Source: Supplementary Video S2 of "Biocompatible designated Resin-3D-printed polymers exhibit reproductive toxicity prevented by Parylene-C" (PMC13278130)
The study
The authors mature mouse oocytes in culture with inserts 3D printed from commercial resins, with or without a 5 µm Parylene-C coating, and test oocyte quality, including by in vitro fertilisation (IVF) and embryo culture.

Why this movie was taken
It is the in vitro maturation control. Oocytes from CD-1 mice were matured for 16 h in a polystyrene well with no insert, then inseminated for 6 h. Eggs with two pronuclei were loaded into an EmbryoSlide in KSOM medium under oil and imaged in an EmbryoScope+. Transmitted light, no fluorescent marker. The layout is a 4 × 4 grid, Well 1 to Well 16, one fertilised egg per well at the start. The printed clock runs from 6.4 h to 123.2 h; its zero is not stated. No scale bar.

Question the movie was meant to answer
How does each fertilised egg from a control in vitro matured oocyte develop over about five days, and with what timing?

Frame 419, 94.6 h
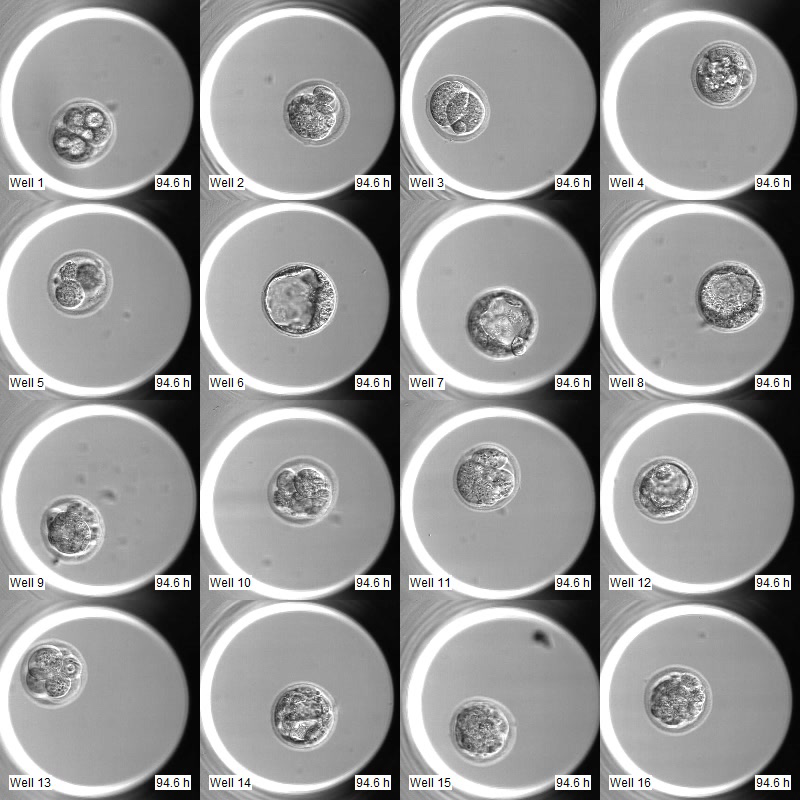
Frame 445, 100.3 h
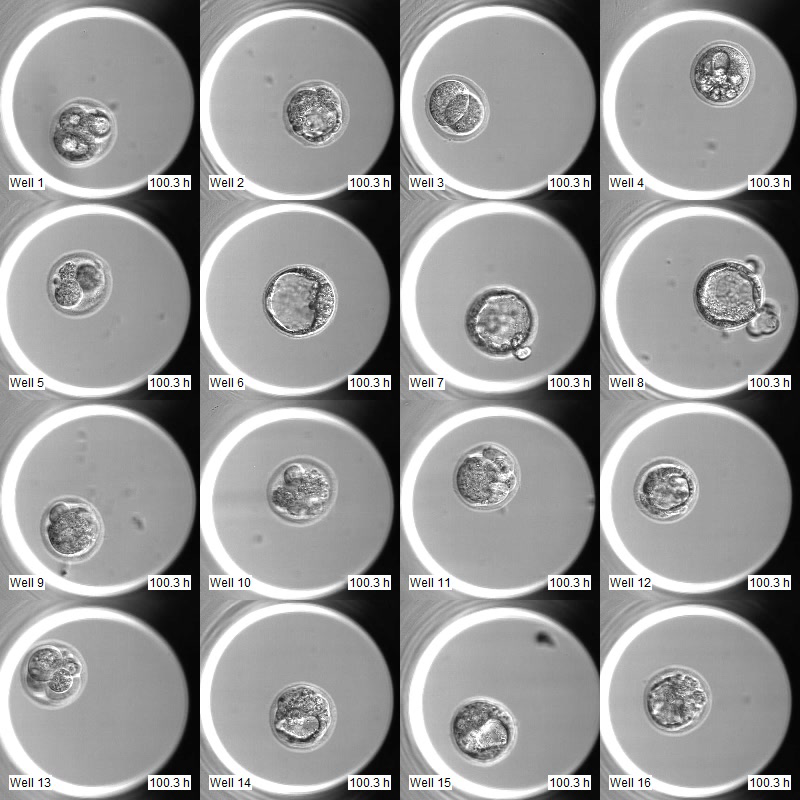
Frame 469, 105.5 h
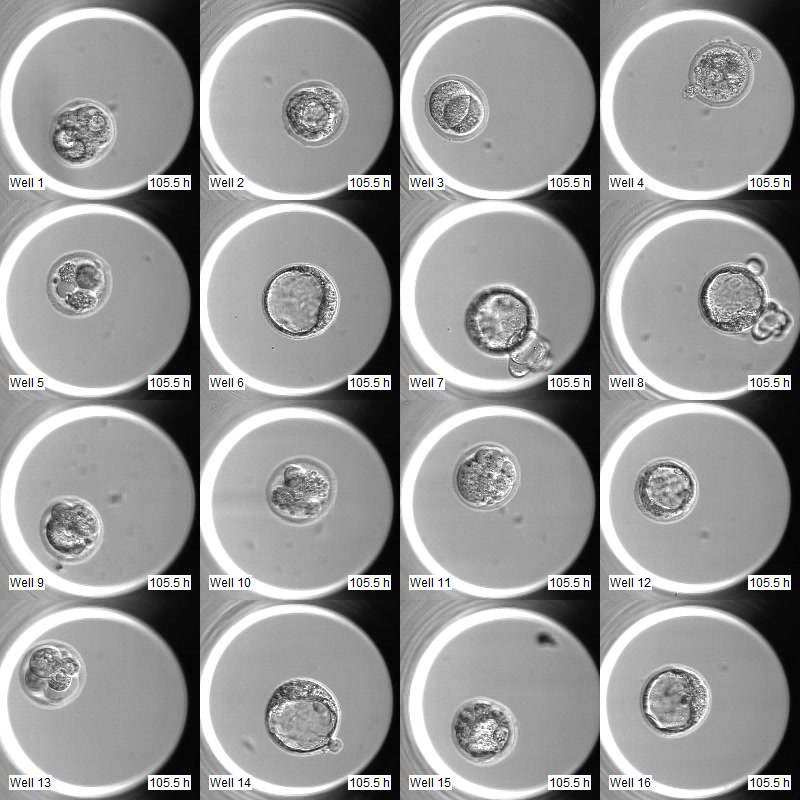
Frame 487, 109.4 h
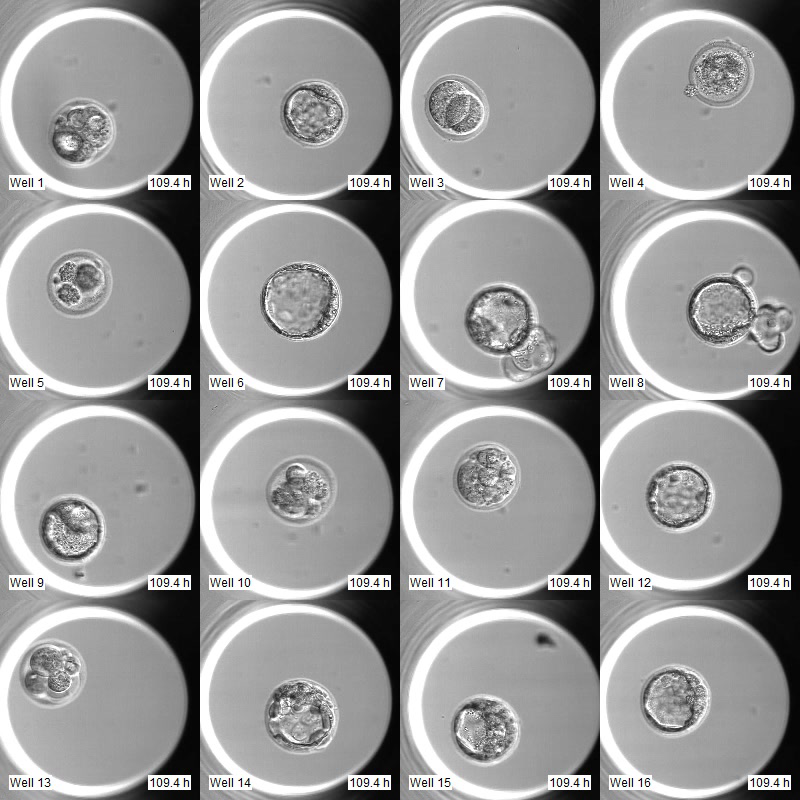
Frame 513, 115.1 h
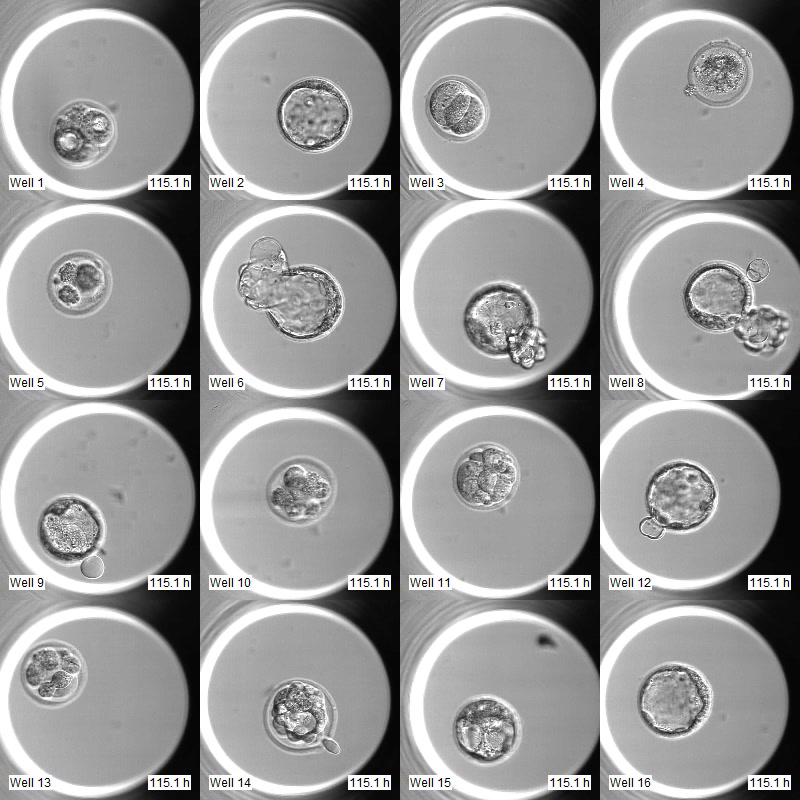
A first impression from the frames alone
Two hatching modes: an early narrow leak seems to stop expansion, while late breach after expansion gives a wide exit. Seen: Wells 7 and 8 extruded material through narrow sites soon after cavitating, and their main bodies then kept nearly the same size and a visibly thick zona rim to the end, while the outside mass became lobed. Wells 6 and 16 expanded and thinned the zona without a breach until about 110 h and 121 h, then opened broad necks within hours. Well 2 is also greatly expanded and unbreached at the end. Inference: an early pinhole may act as a relief valve. Trophectoderm herniates through it, pressure cannot thin the rest of the zona, and the embryo is trapped. Early zona breach would then predict poorer hatching, not better. Wells 9, 12 and 14 are intermediate.

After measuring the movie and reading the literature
Early zona leaks precede trapped mouse blastocysts
In one companion movie, mouse blastocysts that first poked through their shell before stretching it much were not free by the end (0 of 7), while most that stretched it first were (6 of 8), but the early leak did not generally stop them growing.

A mouse blastocyst must leave its zona pellucida. The first reader saw two ways of doing so in control embryos and proposed that an early pinhole bleeds off pressure, stops expansion and traps the embryo. Three tests this needs are missing: no hole was drilled, neck width could not be measured automatically, and zona thickness merges with trophectoderm. Cause and mechanism are therefore untested.

The two styles are real by eye. In Video S2 all five narrow exits (Wells 7, 8, 9, 12, 14) come 2-7 h after the zona starts to stretch, at 1.05-1.12 times its starting diameter. Wells 6 and 16 stretch for 17-20 h, to 1.17-1.18, then open a broad neck. Well 2 is unbreached at 1.23.

That leaking embryos stop growing is not generally true. All five slow down, and Well 8 stalls. But Well 7 ends at 81.4 px, the same as the maximum of Well 6 (80.9 px), which had itself slowed before any breach.

No embryo in Video S2 gets free, so outcome was tested in Video S1, from in vivo matured eggs. Of 15 exiting embryos, six are free beside an empty zona, seven are caught as dumbbells and two are partly out. Six of 8 with the zona stretched by at least 15% at first extrusion are free, against 0 of 7 below that, a cut-off chosen afterwards. Median stretch is 1.26 in free and 1.105 in trapped embryos (p = 0.008). The result survives dropping any one embryo and shifting the scored frames. Well 13 stretches to 1.27 and is still caught; Well 1 exits early and escapes after about 22 h; Wells 2 and 12 bleb first and then tear open. Stretch is not shown to predict better than time: they correlate at 0.86 and the difference is within error. Three embryos in S1 (Wells 3, 5, 12) keep enlarging after their first extrusion.

The best reading is that early exit from a little-stretched zona goes with a dumbbell, in this one movie and scored by one unblinded reader. Weak trophectoderm causing both is not excluded. Video S3 has too few exits to test.

The source paper, in the passages and figures available, reports only percentages hatching and stage times; main Figure 5 could not be opened. The main relation is old: spontaneous small-opening mouse embryos rarely escape, and small laser holes give early hatching and entrapment. Drilled parthenotes leaked cells yet kept expanding and hatched elsewhere. What is left is a measurement of zona stretch at first extrusion, a modest addition.

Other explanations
1. Relief valve (first reader). For: 5 of 5 narrow S2 wells slow after breach; W8 stalls; S3 W14 gains only 1.015 -> 1.074 over 37 h; S1 W14 is flat; S3 W3 gains little in 7 h (1.245 -> 1.265). Against: S1 W3 1.03 -> 1.22 over 29 h, S1 W5 1.12 -> 1.21, S1 W12 1.25 -> 1.34, S2 W7 1.08 -> 1.19, all after extrusion; unbreached S2 W6 slows too. As a general rule 0.15; as a partial brake in some embryos 0.5.
2. Common cause: weak trophectoderm or a weak spot in the zona produces both early herniation and failed exit. Untested. As a contributor 0.5.
3. Stage confounding: early exit is necessarily at small diameter. Stretch and time correlate at 0.86 and cannot be separated with 15 embryos.
4. Follow-up: in S1 trapped embryos had about 15-42 h after first extrusion, while W16 was free in about 5 h and W8 in about 4 h, so short follow-up is unlikely there. But W1 needed about 22 h, so trapped embryos could still escape later. In S2, W9, W12 and W14 had only 10-18 h: undecided.
5. Imaging artefact: lobe switching affects post-breach circles, not the pre-breach diameters used for the test.

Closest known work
PMC4682972 (opened passages), nearest: spontaneous small-opening '8'-shaped hatching in cultured, undrilled mouse embryos; 3% (2/66) and 3.6% (2/56) escape against 79.8% and 73.4% of 'U'-shaped. Same two modes and outcome; no link to zona stretch at breach in the passages read.
PMC3606362 (opened passages): laser holes in ICR mouse morulae. 10 µm holes gave early hatching but fewer complete escapes and more entrapment; 20 µm holes raised complete hatching. Essentially the experiment the first reader proposed, with artificial holes.
PMC5383253 (opened passages): 8- against U-shaped hatching by a 25 µm opening, time-lapse in KSOM; cites lower completion for 8-shaped.
PMC5911372 (opened passages): fertilised embryos start early and take about 42 h; parthenotes keep expanding and break out in about 6 h. With a 5 µm breach, parthenotes extruded some trophoderm yet kept expanding and hatched elsewhere, against a general relief valve.
PMC8564066 (search result only): small piezo hole at morula improves implantation and litter size in mice, a caution against calling early opening harmful in vivo.
Left as new: only the measurement of zona stretch at first extrusion against escape in undrilled embryos (15 embryos, one movie).

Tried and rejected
1. Neck width by bottleneck of the mask: failed, no values used. 2. Zona thickness by radial profile: trophectoderm merges with zona, no values used as thickness. 3. 'Stretch predicts better than time' (claimed in my first draft): AUC difference interval includes zero, withdrawn. 4. Post-breach diameters of S1 dumbbells W1, 7, 9, 10, 15: circle jumps between lobes, not used. 5. Escape in S2: no embryo free, not testable. 6. S1 W4 excluded, no exit. 7. Time of first extrusion: free against trapped p = 0.051, against all not free p = 0.0496. Using the main broad exit instead: diameter p = 0.014 against trapped, 0.012 against all not free; time p = 0.014 and 0.13. No correction for multiple tests.

